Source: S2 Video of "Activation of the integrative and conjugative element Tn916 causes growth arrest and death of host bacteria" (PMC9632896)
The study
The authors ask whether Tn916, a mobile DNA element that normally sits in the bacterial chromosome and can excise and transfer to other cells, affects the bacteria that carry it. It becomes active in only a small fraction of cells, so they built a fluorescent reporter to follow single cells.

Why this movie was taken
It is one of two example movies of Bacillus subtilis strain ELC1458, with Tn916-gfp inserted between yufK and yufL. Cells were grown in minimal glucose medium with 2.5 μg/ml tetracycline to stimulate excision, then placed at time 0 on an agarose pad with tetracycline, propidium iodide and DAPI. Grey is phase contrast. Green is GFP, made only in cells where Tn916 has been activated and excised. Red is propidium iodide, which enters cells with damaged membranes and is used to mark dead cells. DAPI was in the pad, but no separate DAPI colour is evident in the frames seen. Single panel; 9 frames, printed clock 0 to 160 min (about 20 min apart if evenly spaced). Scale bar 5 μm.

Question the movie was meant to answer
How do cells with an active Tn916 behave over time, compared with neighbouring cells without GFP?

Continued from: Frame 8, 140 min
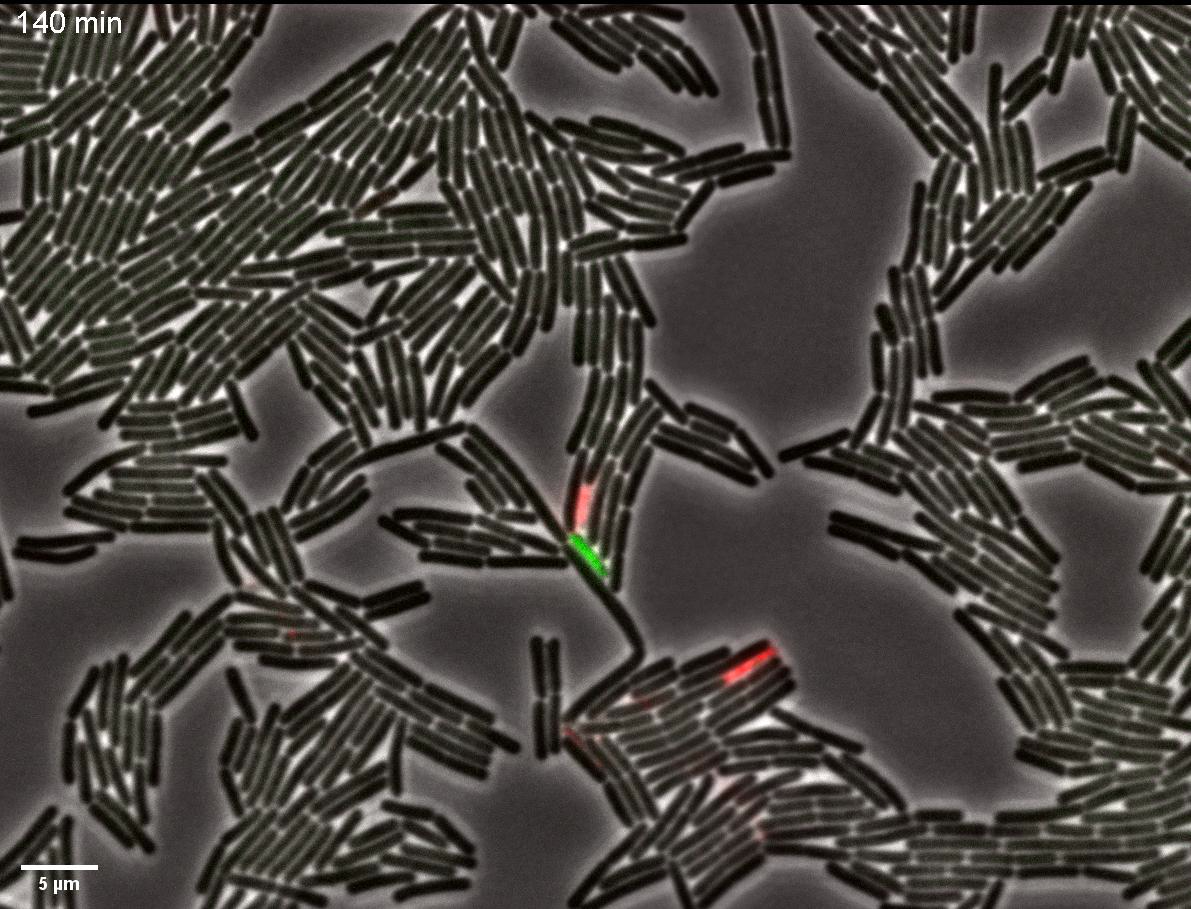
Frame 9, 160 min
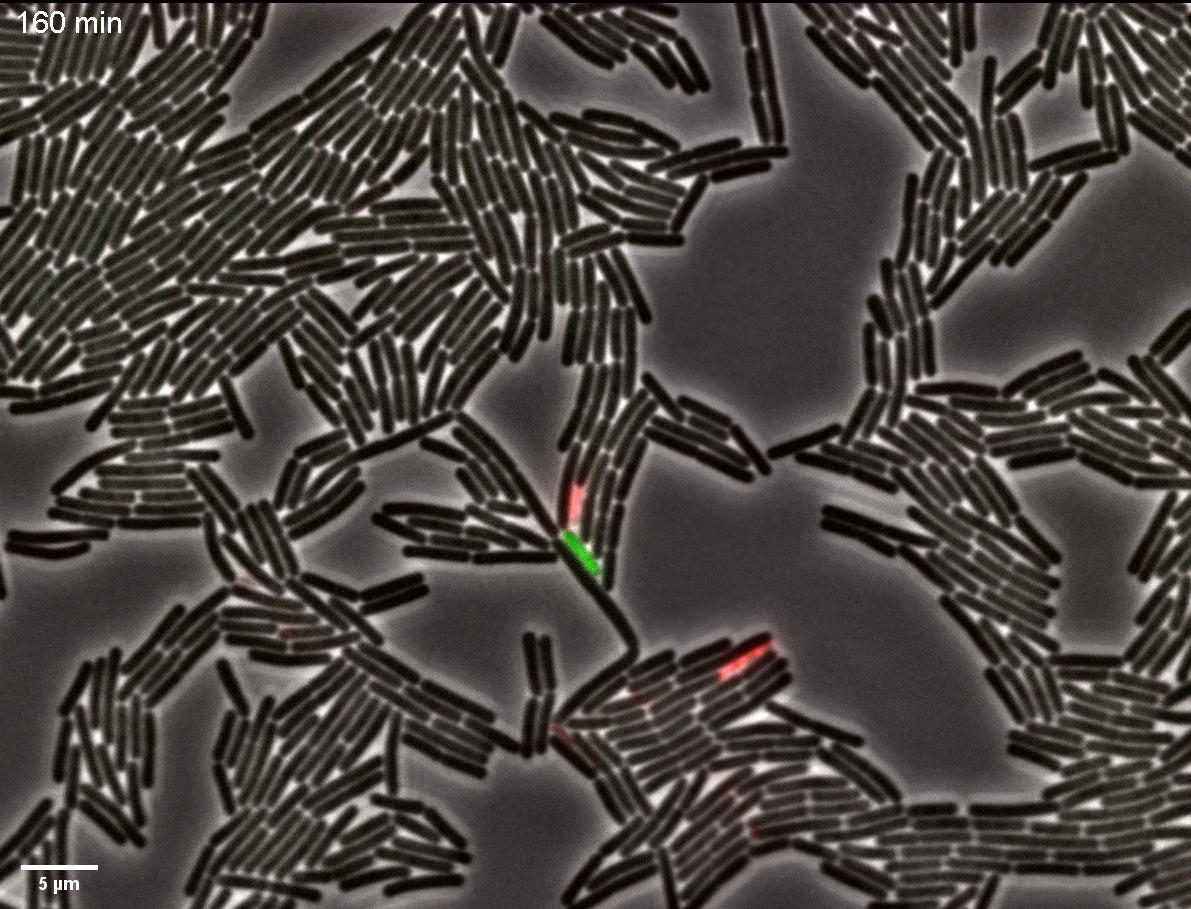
The last activated cell is still alive but arrested: the slanted cell keeps bright GFP, excludes propidium iodide, and has neither lengthened nor divided. Its membrane has held throughout the movie, so activation leads to death at variable times, or perhaps not always.

The two dead activated cells are now decaying. The lower-cluster cell's stain has become narrower and ragged, and the upright cell's stain has shrunk with a faint haze beside it, probably as their envelopes collapse and DNA condenses, disperses or is degraded.

Silent cells remain intact but barely lengthen, their packing almost unchanged, so nutrients, oxygen or crowding are probably limiting the whole population. Growth therefore no longer separates the groups; the evidence for activation-linked arrest comes from the earlier intervals, when silent siblings multiplied. Three of four visibly activated cells died, against very few silent ones. That strongly links activation with arrest and death, but four cells, some probably related, cannot identify the responsible gene product.

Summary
Tn916 sits in every *B. subtilis* chromosome but switches on rarely. Excision circularises the element, so transcription can run across the joined ends into the conjugation genes and the GFP reporter. At 0 min only four cells, two neighbours in each of two clusters, show clear GFP. Three brighten strongly by 20–40 min. Two of these, the upright upper-cluster cell and the right-hand lower-cluster cell, add no clear length. The third, the slanted upper-cluster cell, grows from about 2.7 to 3.8 μm over 60 min, more slowly than silent rods, then stops and ends at about 3.3 μm. None visibly divides. The initially brightest cell is reduced to faint debris by 40 min. The upright cell is still bright at 80 min and is filled with propidium iodide by 100 min. The remaining lower-cluster cell loses part of its GFP by 80 min, holds nearly steady, then fails between 120 and 140 min. The slanted cell stays GFP-bright and dye-excluding at 160 min. Silent siblings elongate, divide and merge their clusters in the same tetracycline until growth slows across the field after about 120 min. A few of them die too, so death does not require visible activation.

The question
Activated cells slow or stop growing, do not divide, and most die, while GFP-negative neighbours multiply. Arrest is not simultaneous: two cells show no clear growth from early on, while one keeps growing slowly until about 60 min. All surviving activated cells are arrested from 60 to 120 min, while silent clusters still expand. The deaths appear at 40, 100 and 140 min: three of four activated cells, against very few of hundreds of silent ones. The movie answers clearly for these cells but only partly in general, because four cells, probably including relatives, are a small sample. It cannot say which element gene is responsible, or whether excision itself, element gene expression or an earlier cell state causes the arrest. The last cell shows that death is delayed or not inevitable.

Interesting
1. Activated cells occur as adjacent pairs. A recent ancestor may have switched and divided before arrest, or relatives may share a state that favours switching. Moderately likely to be kinship, but only two pairs exist. Track lineages from before activation and compare pairing with chance.

2. Death takes different forms. One activated cell disintegrated within 20 min, while two became rod-shaped stained bodies that lasted at least 20–60 min. Both of those were bright 20 min before staining, although one had partly dimmed an hour before. In the companion movie of this strain, the activated cell fades over about an hour before it dies. Membrane failure and wall breakdown may be separate steps. The difference is visible, but its cause is uncertain. Image every minute with membrane and wall dyes, in autolysin mutants and in strains lacking candidate Tn916 genes.

3. A GFP-negative cell at the edge of the lower cluster, near the lysed activated cell, was dead by 80 min. It might be harmed by released material, carry undetected activation, or have died by coincidence. Low confidence, from one event. Map silent deaths against distance from lysed cells, with a more sensitive excision reporter.

